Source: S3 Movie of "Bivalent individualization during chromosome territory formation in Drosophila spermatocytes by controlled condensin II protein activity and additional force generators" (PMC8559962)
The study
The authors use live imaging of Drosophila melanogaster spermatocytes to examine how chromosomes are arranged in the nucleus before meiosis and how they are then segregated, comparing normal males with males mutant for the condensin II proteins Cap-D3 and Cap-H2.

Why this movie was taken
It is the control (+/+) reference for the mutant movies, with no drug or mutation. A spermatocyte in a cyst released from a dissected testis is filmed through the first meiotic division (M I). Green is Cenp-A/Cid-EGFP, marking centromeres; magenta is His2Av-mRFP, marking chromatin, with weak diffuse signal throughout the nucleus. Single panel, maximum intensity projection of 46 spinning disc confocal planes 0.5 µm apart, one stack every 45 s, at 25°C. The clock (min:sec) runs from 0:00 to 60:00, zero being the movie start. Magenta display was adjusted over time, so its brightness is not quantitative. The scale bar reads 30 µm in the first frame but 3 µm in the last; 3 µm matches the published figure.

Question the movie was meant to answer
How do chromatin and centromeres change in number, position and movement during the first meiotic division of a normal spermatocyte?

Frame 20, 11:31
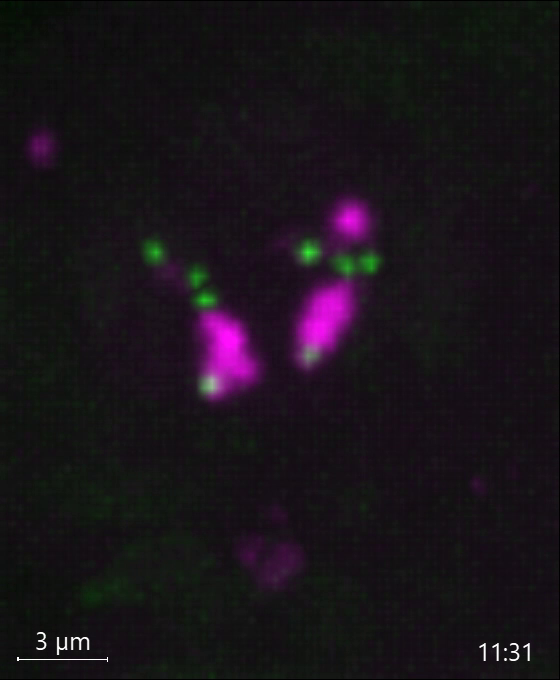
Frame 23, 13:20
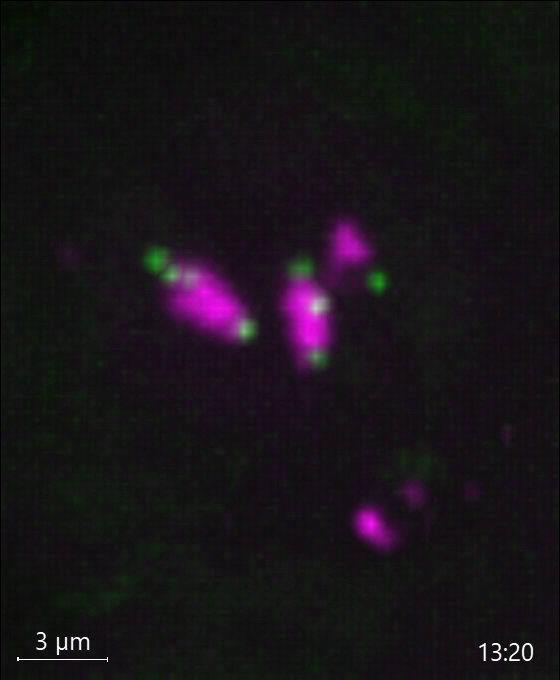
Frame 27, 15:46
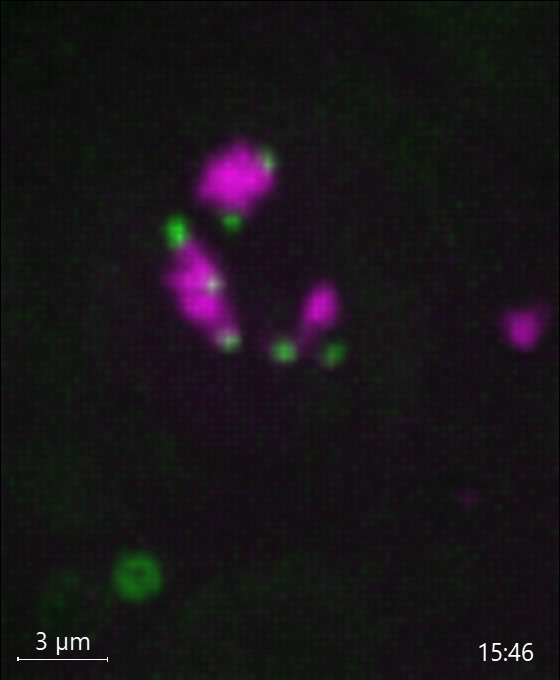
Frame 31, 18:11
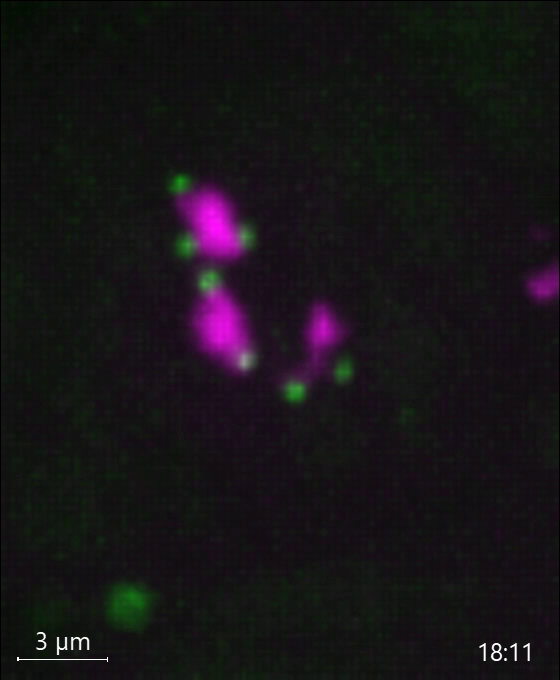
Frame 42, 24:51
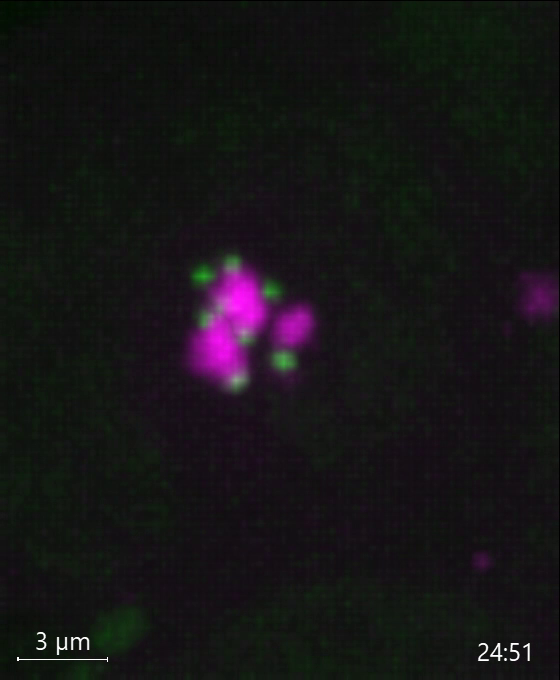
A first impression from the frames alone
An autosomal bivalent travels to the place where one anaphase set later gathers, lies with both centromeres across the axis, then returns: a probable mono-orientation and correction event. Seen: this bivalent moves nearly 5 µm with one Cenp-A spot leading (15:09). It reaches almost the same image position that one chromosome set occupies at about 41:49. At 16:58 its two centromeres lie across the later segregation axis, about equally far from that end. By 18:11 to 20:00 its axis tilts toward the segregation axis, and the bivalent moves back toward the other autosome. Inference: now that the axis is known, this reads as one-sided capture, transport to a pole and a transient stage with both homologous kinetochores facing that pole, followed by reorientation and congression. The notes called it only unsettled turning. Established: prometaphase bivalents can orient wrongly and be corrected. Caveats: poles are unlabelled, the spindle may have rotated between the two times, and depth is lost in projection.

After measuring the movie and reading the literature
A chromosome pair visits one end, then flips
In one normal fly sperm-forming cell, a joined chromosome pair travels about 5 µm towards one end of the division region, turns crosswise and flips end for end before settling in the middle, which fits a self-correction step already described in these cells.

Before the first meiotic division each homologous pair, a bivalent, must attach its two centromeres to opposite poles. The first reader proposed that one autosomal bivalent in this normal cell was drawn to one pole, faced it with both centromeres, and was then corrected. Poles, microtubules and depth are not visible, so same-pole attachment cannot be tested here. All counts are one bivalent in one cell unless stated.

The movement is real. Ab moves 4.86 µm in three 45 s intervals while Aa moves only 0.27 µm. One Cenp-A spot leads. Ab stops about 1 µm from where one anaphase set later gathers. In frame 29 its centromeres lie 68° to the later division axis; the angle falls to 23° by frame 40. Tracking adds a feature not reported by the first reader: the pair turns over, and the spot that led upward ends below.

Some measurements weaken this. Linking all eight spots jointly, the trailing spot is nearly tied with a chromosome 4 spot at frames 27 to 29 (0.82 µm on 6.12). The order still reverses on that link, by less. Spot separation shrinks, so the pair probably tilts in depth. The diffuse haze is too round at that time to give an axis, and the axis seems to rotate by up to 40° before anaphase. With chromatin masked out, however, haze above Ab drops to cytoplasm level in frames 26 to 30 while it stays high below, and Aa has haze on both sides. Ab is therefore at the edge of the spindle region.

Re-orientation is thus the best reading, about 75%. Whether the second centromere was pulled to the same end or merely swung is open. XY in the same cell also has both centromeres on one side in frames 25 to 32, then one crosses, making two of four bivalents.

None of five other movies is a fair test: three have clumped mutant chromosomes, one has univalents, and the other normal cell has telomere label and no such excursion.

The source paper states that saltatory centromere-led movements precede bi-orientation, and Fig 4A shows the crosswise stage without comment. Figs 2, 5 and 8 add no normal centromere record of it. PMC5957430 had already scored one such re-orientation in each of five normal cells, with example stills. This is a clear example of known behaviour. What is left is a hint that stages with both centromeres to one side may be commoner than that count; it needs 3D tracks with pole markers.

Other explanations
(a) One kinetochore attached and the free one swinging passively, then caught by the other pole. Still re-orientation, inside the 75%. For: in four of the five published events the partner was described as having no pole interaction or was not pulled. Against: c1 jumps 1.8-2.4 µm in 45 s while c2 moves 0.6 µm. About 40%. (b) Spindle or nucleus rotation makes a steadily bi-oriented pair look crosswise. Against: Aa is nearly still and the XY spot line keeps its angle (76-83° to the anaphase axis, frames 25-30) while Ab turns by about 175° in frames 25-34. About 7%. (c) Tipping in depth. Some is likely, but tipping without a real turn does not predict the travel or the steady tilt back. About 8%. (d) Spot mis-linking with chromosome 4. Near-tie for c1 at 27-29; the order still reverses on the alternative link. About 10%. (e) Drift or spliced frames: rejected.

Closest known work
PMC5957430 (opened; cited as the group's earlier control analysis): tracked kinetochores in normal Drosophila spermatocytes. Re-orientation is scored when one kinetochore jumps to one pole and later to the other; one event in each of five cells, stills in Fig 4F,G (text and legend read; figure not viewed). It says transient unipolar attachments drive jumps, and control pairs make on average two polar-equatorial excursions. Same: cell type, stage, type of marker, behaviour, under 10 min. Differs: in one of the five events the partner was pulled to the opposite pole in between; in the others it had no pole interaction. Here the partner seems to move to the same end. Left as new: only that untested detail, and XY doing something similar in the same cell. PMC2107850 and PMC2112869 could not be opened and are leads only. PMC2615114 (oocytes, abstract only): different sex and spindle.

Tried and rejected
Whole-cell drift and spliced frames. Poles from green cytoplasmic shading: not decisive. Haze ellipse as spindle axis: nearly round in frames 26-29 and includes chromatin, so replaced by the chromatin-masked above/below test. Swapped c1/c2 links and joint 8-spot assignment: preferred track is cheapest, but nearly tied for c1 at 27-29. Repeat in S2, S4, S5, S6, S11: no fair comparison.

